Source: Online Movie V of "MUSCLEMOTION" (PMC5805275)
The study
The authors write an open-source ImageJ tool that measures contraction from changes in pixel intensity between video frames, and test it on heart preparations from single cells to whole hearts.

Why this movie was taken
It is the example recording of an engineered heart tissue (EHT), a three-dimensional bundle containing cardiomyocytes derived from human pluripotent stem cells, held between flexible posts. It belongs to the comparison of the tool with the standard method for each preparation, which for EHTs is post deflection. Single greyscale view, with no fluorescent marker mentioned. The cell line, any drug or pacing, and the frame rate are not stated for this movie, and no clock is printed. EHT recordings in the paper were JPEG-compressed, and many frames in this file are repeats. Scale bar 1 mm.

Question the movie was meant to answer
How does the tissue move over time, where in the tissue is the movement, and can it be measured from the video?

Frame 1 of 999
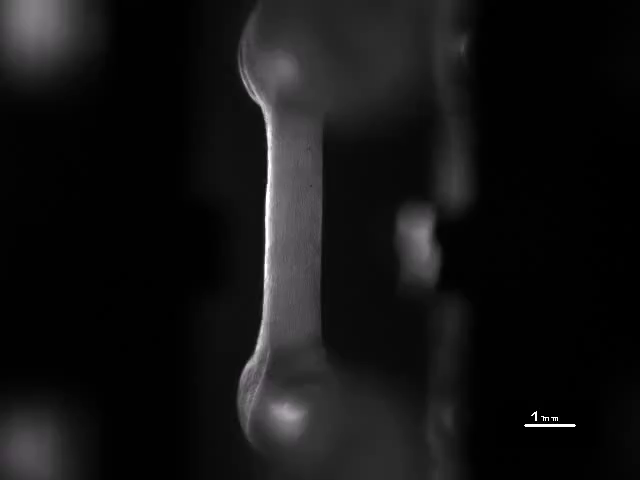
This engineered heart tissue is a strip of human pluripotent stem cell-derived cardiomyocytes in a matrix, strung between two flexible posts. In tissues of this kind, the cells remodel and compact a hydrogel, usually fibrin, while tension between the posts aligns them along its length. An action potential then lets calcium into each cardiomyocyte and triggers further release from the sarcoplasmic reticulum; calcium frees actin for myosin, and the sarcomeres shorten. Gap junctions spread excitation so that the cells pull almost together. The posts bend inward, loading the muscle more as it shortens, and their recoil helps re-stretch it once calcium is removed.

The movie tests whether pixel changes across the tissue can report this beat as well as post deflection does, and where the motion lies.

Here the tissue looks compact and intact: a straight band about 1 mm wide and between 4 and 5 mm long, widening into a bulb around each post. Faint lengthwise streaks fit fibres aligned with the load, though individual cells and sarcomeres are not resolved. The straight sides show the band is held taut, but tension is present at rest too, so one frame cannot tell relaxation from contraction. Later post spacing will decide that.

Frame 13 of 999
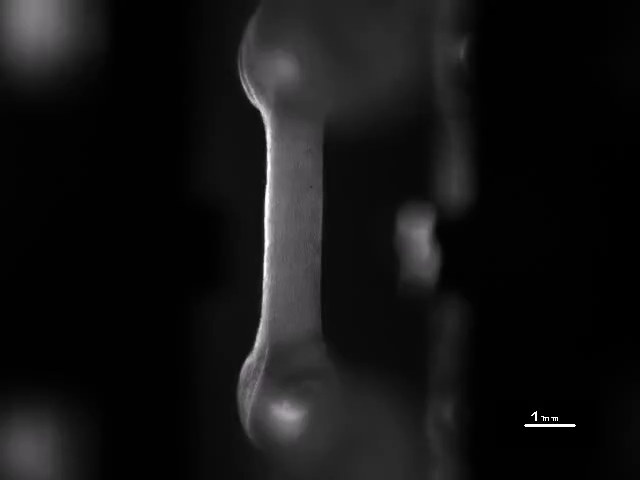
The tissue starts to contract at the end of this interval. It lies still until about frame 10; by frame 13 both ends are moving inward. The tissue wrapped around the far post has travelled about 100 µm toward mid-band and the tissue at the post nearer the scale bar about 70 to 100 µm the opposite way, more than half of a full stroke if the muscle goes on shortening. A small dark speck in the muscle, between mid-band and the far post, shifts the same way as its end by only about 20 µm.

Opposite movement of the two ends rules out drift of the whole preparation, so the cardiomyocytes are shortening against both posts. The still phase was therefore diastole, when cytosolic calcium is low and few myosin heads cycle on actin, and frame 1 shows the resting length. Underneath, an action potential has probably just released calcium along the strip. Much of the movement comes in one abrupt step, probably because the recording skips there, so the speed of this upstroke cannot be taken from it.

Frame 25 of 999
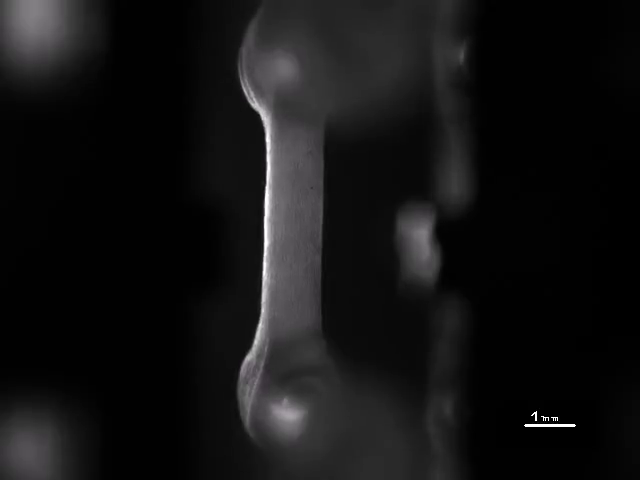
The tissue completes its contraction and holds it. Shortening peaks at about frames 19 to 23; at frame 25 it has only just begun to ease. The bulb around the far post is drawn inward by roughly 165 µm from rest and the folds around the post nearer the scale bar by roughly 130 to 140 µm, so the strip is about 300 µm shorter between its two ends, between 4 and 5% of its length.

The band also thickens by nearly 40 µm, about 3%, which is what muscle of constant volume should do as it shortens. The dark speck is about 40 µm closer to mid-band than at rest. At this plateau crossbridge force is probably balanced by the bent posts, whose load rises with every micrometre of shortening. The tissue beyond each post moves inward with the bulb, so the posts are most likely yielding, rather than tissue sliding over rigid ones. Calcium and force themselves are not reported by this unlabelled view.

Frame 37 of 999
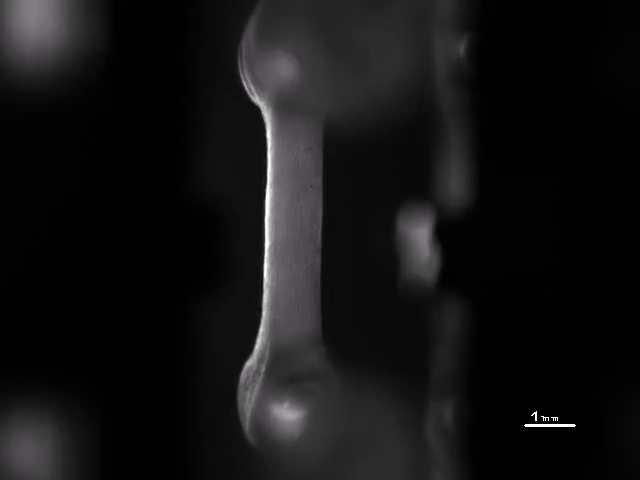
The tissue relaxes through most of its stroke in this interval. Both ends move outward together: the far bulb goes back by about 130 µm and the folds around the post nearer the scale bar by about 90 to 100 µm, so at frame 37 only about a fifth to a third of the shortening is left. The dark speck returns toward the far post with its end, and the band thins again.

The muscle is being re-stretched. Underneath, SERCA and the sodium-calcium exchanger are probably removing calcium from the cytosol, crossbridges detach, and the bent posts recoil and pull the cells back toward their resting length. The return is fastest in the middle of the interval and slows as the posts straighten, which fits a falling elastic load acting against the last attached crossbridges and the viscosity of the tissue, although the image cannot separate these.

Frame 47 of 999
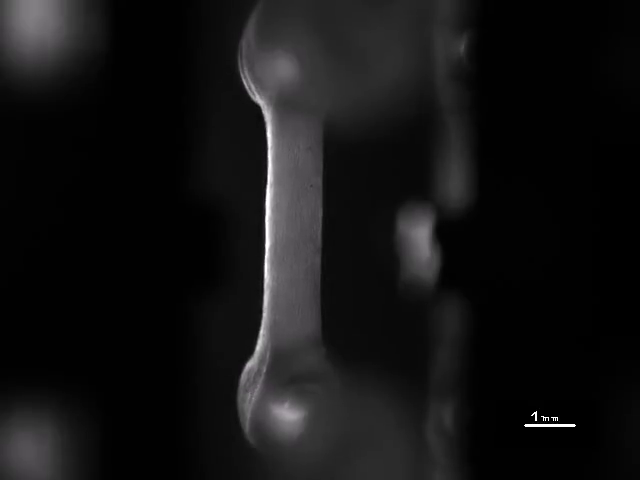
The tissue finishes relaxing and settles at its resting length. In the first half of the interval the far bulb covers its last 35 µm or so outward and the other end its last 20 to 40 µm; from about frame 43 to 47 both ends are still, within about 12 µm of where they were in frame 1.

One full cycle has now been seen: rest, contraction drawing both ends inward, a short plateau, and re-stretch. The late approach to rest is slow, as expected when few crossbridges remain attached and the posts are almost straight, so that little recoil is left to drive it. In diastole the passive tension of cells and matrix probably balances the posts again. Lengthwise streaks and folds also sharpen at rest without moving along the load axis; that is an effect of compression, which a pixel-change measurement could add to the true movement.

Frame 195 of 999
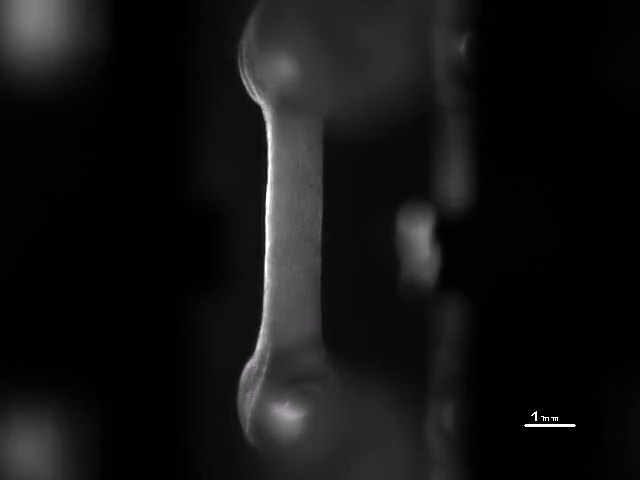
The tissue beats three more times in this interval and is at rest again at frame 195. Contraction peaks at about frames 71, 121 and 167, each drawing the far bulb inward by about 170 µm and the opposite end by about 130 to 140 µm, then letting both return. The stroke is the same each time, so recruitment of the cells along the strip is probably complete or at least repeatable from beat to beat.

The first two of these beats start about 50 frames apart. Before the third the gap is about 46 frames, and the plateau of the beat just before it is also cut short, so the recording has probably dropped a few frames rather than the pacemaker having sped up.

Between beats the post ends return to the same spacing and the band to the same width, with no sign of contracture, matrix creep, tearing or slipping on the posts. Calcium removal and post recoil are therefore probably complete enough to restore diastolic length before the next excitation.

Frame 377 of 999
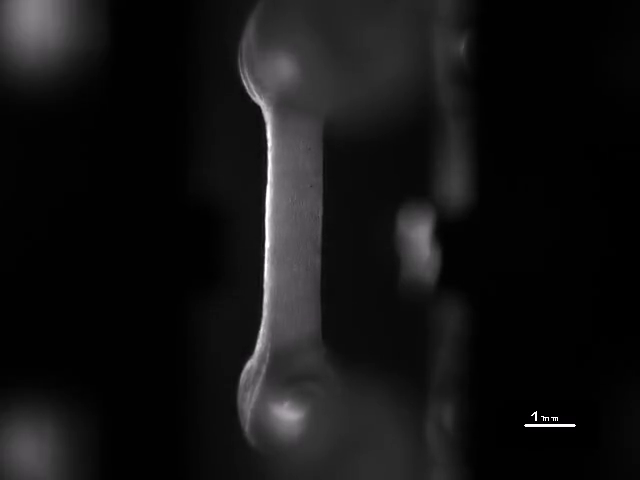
The tissue contracts four times in this interval, and frame 377 catches the end of the last relaxation, with less than a tenth of the far end's stroke left. Each beat draws the far bulb inward by about 170 µm and the end near the scale bar by about 130 to 140 µm, from an unchanged resting length.

Two natural marks show how the movement is shared. A faint mark nearer the far post travels roughly 55 to 80 µm toward mid-band, while the sharper dark speck nearer the middle travels roughly 25 to 45 µm. Drift would carry both equally, so the muscle between them is shortening and displacement adds up toward the end.

Underneath, each calcium transient is probably recruiting crossbridges against the posts, whose recoil re-stretches the cells once calcium is cleared. Resting post spacing and band width match frame 195, so passive tension shows no sign of rising or failing.

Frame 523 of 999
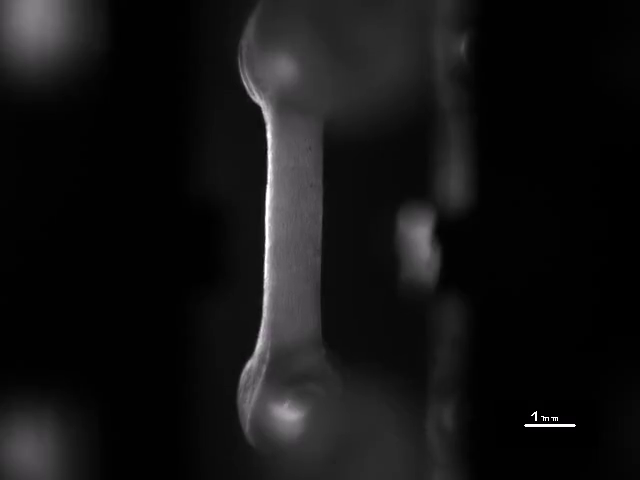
The tissue goes through three more beats and is almost fully re-stretched at frame 523. Both ends move inward in each one, the far bulb by about 170 µm and the end near the scale bar by about 130 µm, and the band thickens by nearly 40 µm at the peak. The mark nearer the far post moves roughly 80 to 85 µm toward mid-band and the dark speck nearer the middle roughly half as far or less, so the two draw closer, as they should if the muscle itself shortens.

The still phase before each twitch is diastole, while the plateau probably marks the balance of crossbridge force against the bent posts. Stem cell-derived cardiomyocytes often fire spontaneously because they are immature, but external pacing could drive the same beat, and both would look alike here.

Between beats the band has the same length and width as at frame 377, with no sign of contracture or slipping.

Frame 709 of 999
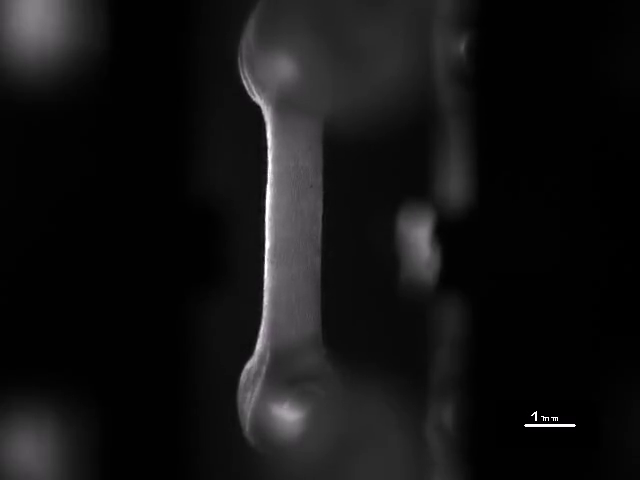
The tissue beats four times in this interval and is close to rest again at frame 709. The two ends are drawn together in each beat, the far bulb by about 170 µm and the tissue around the post near the scale bar by about 120 to 140 µm, and they start and stop within about half a frame of each other. That is what shortening between two bendable posts should do, and it means excitation reaches both halves of the strip nearly together at this time resolution. Known gap-junction coupling would do this, but so would field pacing.

Each cycle runs as a rise of about 8 frames, a plateau of about 10, a return of about 12 and a rest of nearly 20, so the muscle spends more of the cycle active than at rest.

Underneath, a near-synchronous calcium transient is probably recruiting crossbridges along the band, before calcium removal and post recoil re-stretch the cells. The stroke is the same size as in the previous interval. Post spacing and band width at rest match frame 523, so many beats have left no visible creep, slipping or contracture. Fine surface texture softens and returns with compression, and pixel-change measurement could count that as extra motion.

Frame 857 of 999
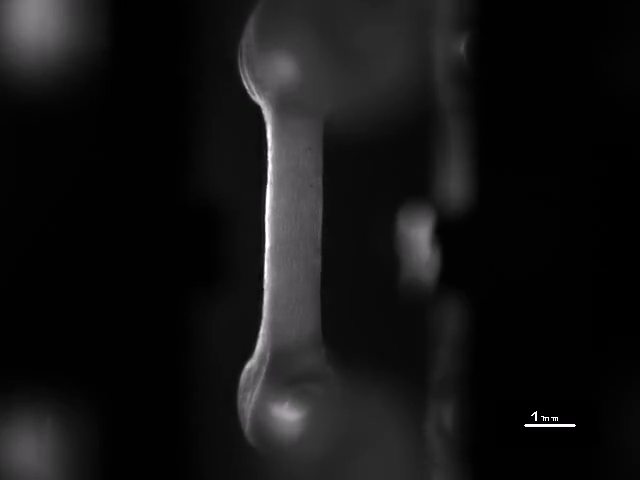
The tissue beats three more times around an unchanged resting state and is at rest at frame 857. The mark nearer the far post moves roughly 60 to 80 µm toward mid-band and the dark speck nearer the middle less than half as far, while the far bulb travels about 170 µm and the folds around the post nearer the scale bar about 120 to 130 µm the opposite way.

This gradient shows where motion lies. If cardiomyocytes along the band shorten together against two yielding posts, displacement accumulates toward the ends and nearly cancels in the middle, even though the middle cells may pull just as hard. Pixel change would therefore map where tissue travels and where it has contrast, not where force is made. The far end travels somewhat further than the other, so slightly unequal post stiffness or post loading is possible.

Resting length and band width match frame 709, suggesting that calcium clearance and post recoil still restore the cells between beats, with no visible contracture, creep or slipping.

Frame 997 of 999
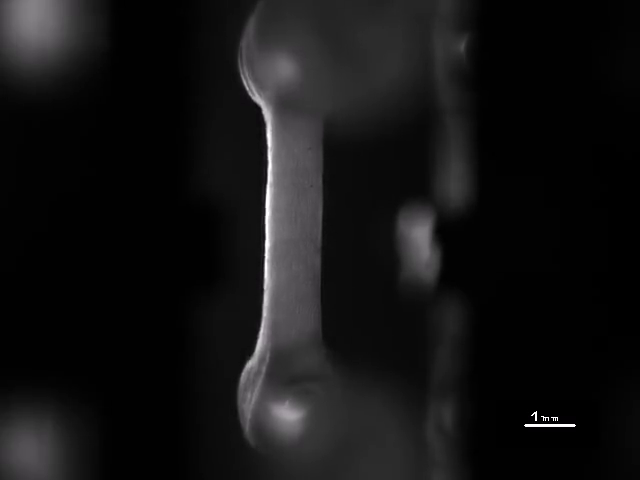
The tissue completes three more beats and is re-stretched almost to its resting length at frame 997. Both ends move inward each time, the far bulb by about 170 µm and the opposite end by about 130 µm, so the stroke is undiminished. Shortening rises in about 8 frames, while an undisturbed return takes about 12, as expected if calcium release recruits crossbridges faster than SERCA and the sodium-calcium exchanger clear calcium. The last return contains an abrupt step where the recording skips, and true speeds need the frame rate.

The mark nearer the far post moves roughly 60 to 80 µm and the dark speck nearer the middle about half as far. The first lies about twice as far from mid-band as the second, so this fits fairly uniform shortening of the band about a nearly central still point; nothing here requires a weak or unevenly populated segment.

Between beats, band width and post spacing match frame 857, with no contracture or slipping. Pixel change can probably detect this beat, but calibrated post deflection is needed for force.

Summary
The human stem cell-derived cardiomyocytes beat together as one muscle strung between two flexible posts. In such tissue, each action potential raises calcium, crossbridges shorten the strip, and post recoil re-stretches it as calcium is cleared; none of these molecular steps is visible here. The tissue makes 21 nearly identical beats. In each, the bulb around the far post moves about 170 µm toward mid-band and the bulb around the post near the scale bar about 130 µm the other way, so the strip shortens by about 300 µm, between 4 and 5%, and the band thickens by about 3%. The tissue is at rest in frame 1, is already contracting at frame 13, is near peak at frame 25, is mostly relaxed at frame 37 and rests by frame 47. It returns to its resting position, within about 10 to 20 µm, between beats to the end of the movie, without visible contracture, creep or slipping.

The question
Largely answered for motion. The tissue moves rhythmically along its load axis. Motion is greatest at both ends and falls almost evenly to nearly zero close to mid-band. A mark about 1.6 mm from mid-band travels about 75 µm and a speck about 0.9 mm from it about half as far. The tissue beyond each post moves inward with its bulb, so both posts most likely bend. Rhythm, stroke and relative shortening are measurable from the video. Rate in seconds, true contraction speeds and force are not, without frame rate and post stiffness, and agreement between pixel change and post deflection was not tested here. Pixel change would be largest at the bright edge and the bulbs, where tissue both moves and has contrast.

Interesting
1. The beat is extremely regular. About half of the beat intervals last 49.8 frames and vary by only about 0.1 to 0.2 frame; the others are about 4 frames shorter. In several of these shorter cycles the movement jumps or the plateau is cut, so dropped frames are the likely cause. Unpaced engineered heart tissue is reported to spread excitation with some irregularity over time (PMC8828044), so such regularity favours external pacing, though one stable pacemaker region cannot be excluded. Record pacing status and original time stamps, then map voltage or calcium to find where excitation starts.

2. The strip shortens nearly uniformly and its two ends move within about half a frame of each other, but the far end travels about a quarter further. Unequal post stiffness, or a bulb seated differently along its post, could cause this without any difference between the cells. Confidence in the difference is good, in its cause low. Calibrate both posts, track beads along the band, then stain sarcomeres in the same tissue.

3. Shortening rises in about 8 frames and returns in about 12, and the muscle stays above half of its stroke for about two-fifths of the cycle. Slow calcium removal, common in immature cardiomyocytes, or slow crossbridge detachment could prolong the return, but the beat may simply be fast. The order of rise and return is fairly certain, its cause is not. Record calcium and post deflection together at known frame rate, varying pacing and SERCA activity.

